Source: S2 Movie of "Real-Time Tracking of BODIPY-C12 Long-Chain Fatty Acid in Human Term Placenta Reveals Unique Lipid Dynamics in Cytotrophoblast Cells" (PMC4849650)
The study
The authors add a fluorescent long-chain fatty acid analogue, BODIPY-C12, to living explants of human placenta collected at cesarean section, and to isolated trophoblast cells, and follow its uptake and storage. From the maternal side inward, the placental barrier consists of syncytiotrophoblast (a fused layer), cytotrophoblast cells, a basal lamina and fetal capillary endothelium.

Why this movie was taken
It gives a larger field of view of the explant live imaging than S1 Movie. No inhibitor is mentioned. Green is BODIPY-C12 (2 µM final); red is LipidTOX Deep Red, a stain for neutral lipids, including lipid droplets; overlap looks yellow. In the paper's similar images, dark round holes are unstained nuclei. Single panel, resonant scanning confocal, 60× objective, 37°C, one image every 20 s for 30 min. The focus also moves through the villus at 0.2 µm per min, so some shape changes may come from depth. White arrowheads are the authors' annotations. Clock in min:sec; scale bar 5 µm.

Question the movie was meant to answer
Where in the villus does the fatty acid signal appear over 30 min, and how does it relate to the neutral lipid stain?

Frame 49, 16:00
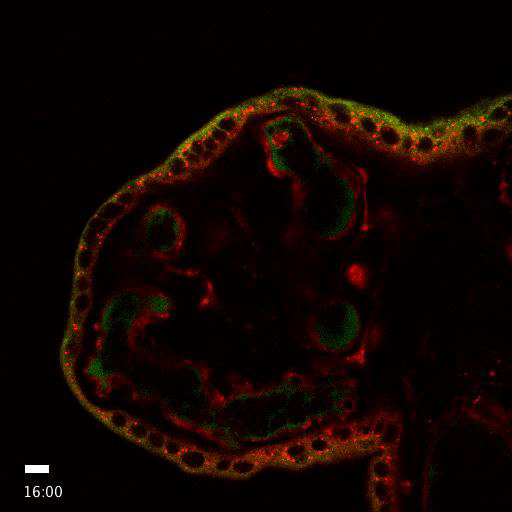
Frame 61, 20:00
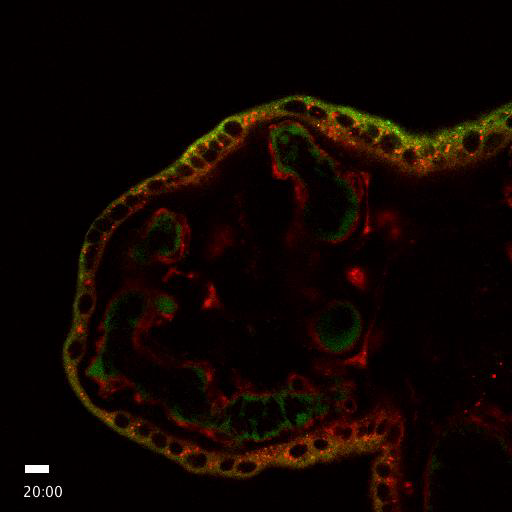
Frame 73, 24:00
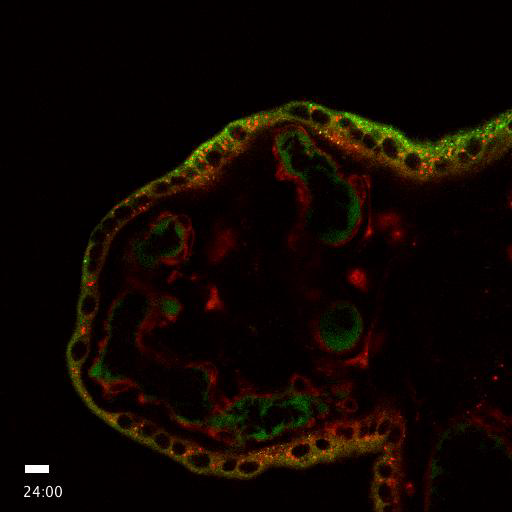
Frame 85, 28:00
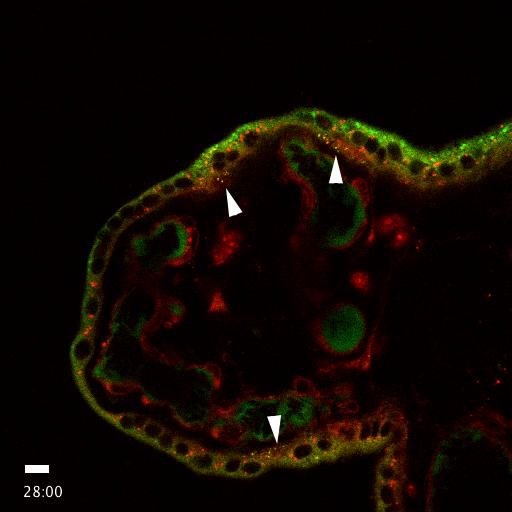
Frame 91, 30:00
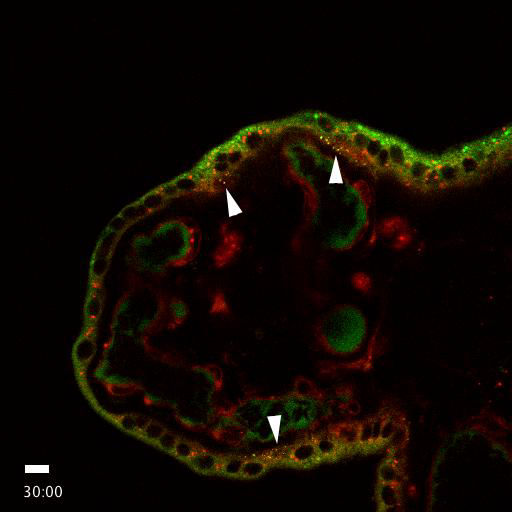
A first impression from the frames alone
Double-labelled puncta sit in a patch of cytoplasm with less diffuse tracer than the layer above. Seen: from about 18:00 small puncta with both BODIPY-C12 and LipidTOX appear in a basal patch. Its diffuse signal stays dominated by LipidTOX, while the maternal-side cytoplasm around the nuclei becomes dominated by BODIPY-C12. The change between the two is fairly abrupt, not an even gradient. The storage-like puncta therefore lie where diffuse tracer looks low, not where it is highest. Inference: this could be a separate cytotrophoblast that receives fatty acid from the syncytium and esterifies it quickly enough to keep its free pool small. Storage would then depend on cell type rather than on tracer supply. A basal depth effect within the syncytium could look similar.

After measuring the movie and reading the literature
Placental fat droplets form in inner-layer cells
In living human placenta a traced fatty acid appears in fat droplets deep in the outer cell barrier, as the source paper already reports; the cytoplasm around the droplets held less loose tracer at only one of three marked places, and there only until about 24 minutes.

The human placental barrier has a fused outer layer, the syncytiotrophoblast, over single cytotrophoblast cells. The first reader saw double-labelled dots in a basal patch with little diffuse tracer, and proposed a cytotrophoblast that stores fatty acid so fast that little stays loose. No membrane label, inhibitor or fixed-focus stack exists for this movie, so cell identity and mechanism cannot be tested here.

The dots are real at 3 of 3 arrowheads and coincide with LipidTOX far above chance. Their rising number in S2 is confounded by the moving focus. S1 shows it better: green dots in one outlined cytotrophoblast go from 0-1 to 16, against 0-2 in adjacent syncytium. The paper reports this and cites both movies, identifies the layer with HAI-1 and E-cadherin, and lowers the droplets with triacsin C and phloretin.

The added claim, low diffuse tracer, is partly right. Around dots in the vessel patch, green is 0.64-0.66 of cytoplasm at the same depth at frames 49-61, with red not raised, so the deficit is in the tracer itself. It shrinks to 0.86 by frame 73 and is gone by frames 79-87 (1.08, 1.01), although dots persist. Only at the end does bright LipidTOX (1.40) account for the red look. That corrects my first reading, drawn from frame 87 alone. The other two patches never show a clear deficit, and the left one becomes up to 1.9 times brighter than control. The count is 1 of 3 patches.

S1 also speaks against a small pool: its cytotrophoblast has 1.6 to 2.5 times the syncytium's diffuse green throughout the period with dots, and Fig 2A shows a bright cytotrophoblast. The Discussion calls fatty acids more highly sequestered in these cells. The abrupt boundary is unresolved: a step is favoured in pooled patch columns but is broad and varies between windows.

What is seen is a temporary shortage of tracer at one patch that fills faster than the layers above. Late arrival at a basal site, or focus movement, explains the filling more simply than esterification holding the pool down, but late arrival does not explain why droplets were labelled first. BODIPY brightness cannot tell free from esterified molecules.

Cell-type-dependent storage is the paper's headline. What is left as new is narrow: one patch where labelled droplets preceded local filling. A membrane label and a fixed-focus stack, with more cells, would decide it.

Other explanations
1. Fast esterification keeps this cytotrophoblast's free pool small (first reader). For: frames 49-73, puncta labelled while surrounding green is 0.64-0.86 of control. Against: the deficit vanishes by frame 79 with puncta still present; 0 of 2 other patches and 0 of 1 S1 cell show it; BODIPY intensity does not separate free from esterified tracer, and CTB makes labelled neutral lipid and phospholipid while NEFA remains visible on TLC. About 0.12.
2. Focus or depth effect: the scan brings a different part of the layer, or the basal edge, into the window. For: basal area in focus grows; red at the window is also slightly low at frames 49-55 (0.82-0.83), as edge fall-off would give. Against: around puncta red is near 1 while green is 0.66. About 0.3 for the temporary deficit.
3. One syncytium with a plain gradient, no separate cell. For: neighbours show a smooth fall. Against: local red excess at frame 87, droplets like those in labelled cytotrophoblast. About 0.2.
4. Codec mixing or bleed-through makes the yellow. Against: red-only droplets in the same frames; the paper reports no detectable bleed-through. About 0.03.

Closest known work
PMC4849650 (source, opened): same droplets, layer and cell-type conclusion; differs in showing high diffuse tracer in cytotrophoblast. Left as new: a temporary low-tracer zone at one patch. 
PMC11546831 (opened at passages): nearest other paper; primary cytotrophoblasts take up BODIPY fatty acids and syncytialised cells much less; cultured cells, no layers. 
PMC7601624 (opened at passages): review citing the source; the passages say nothing on diffuse tracer. 
PMC8081658 (not opened): perfusion and modelling of fatty acid transfer. 
Kolahi 2018, Placenta (uptake kinetics), seen only in a reference list; not found by search.

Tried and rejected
My first explanation (red denominator only, from frame 87: green 0.94, red 1.63) was rejected as a general account after time-resolved tests. First mask count failed on an empty region, rerun in a check. Abrupt step versus gradient: unresolved. Hand-placed profiles crossed nuclei and are not used. Puncta counts as proof of formation in S2 rejected. Rim windows without patch definition were uninformative. Frames 91-136 excluded; mean red fell 19.8 to 14.6, which inflates green fractions, so absolute channels were used.

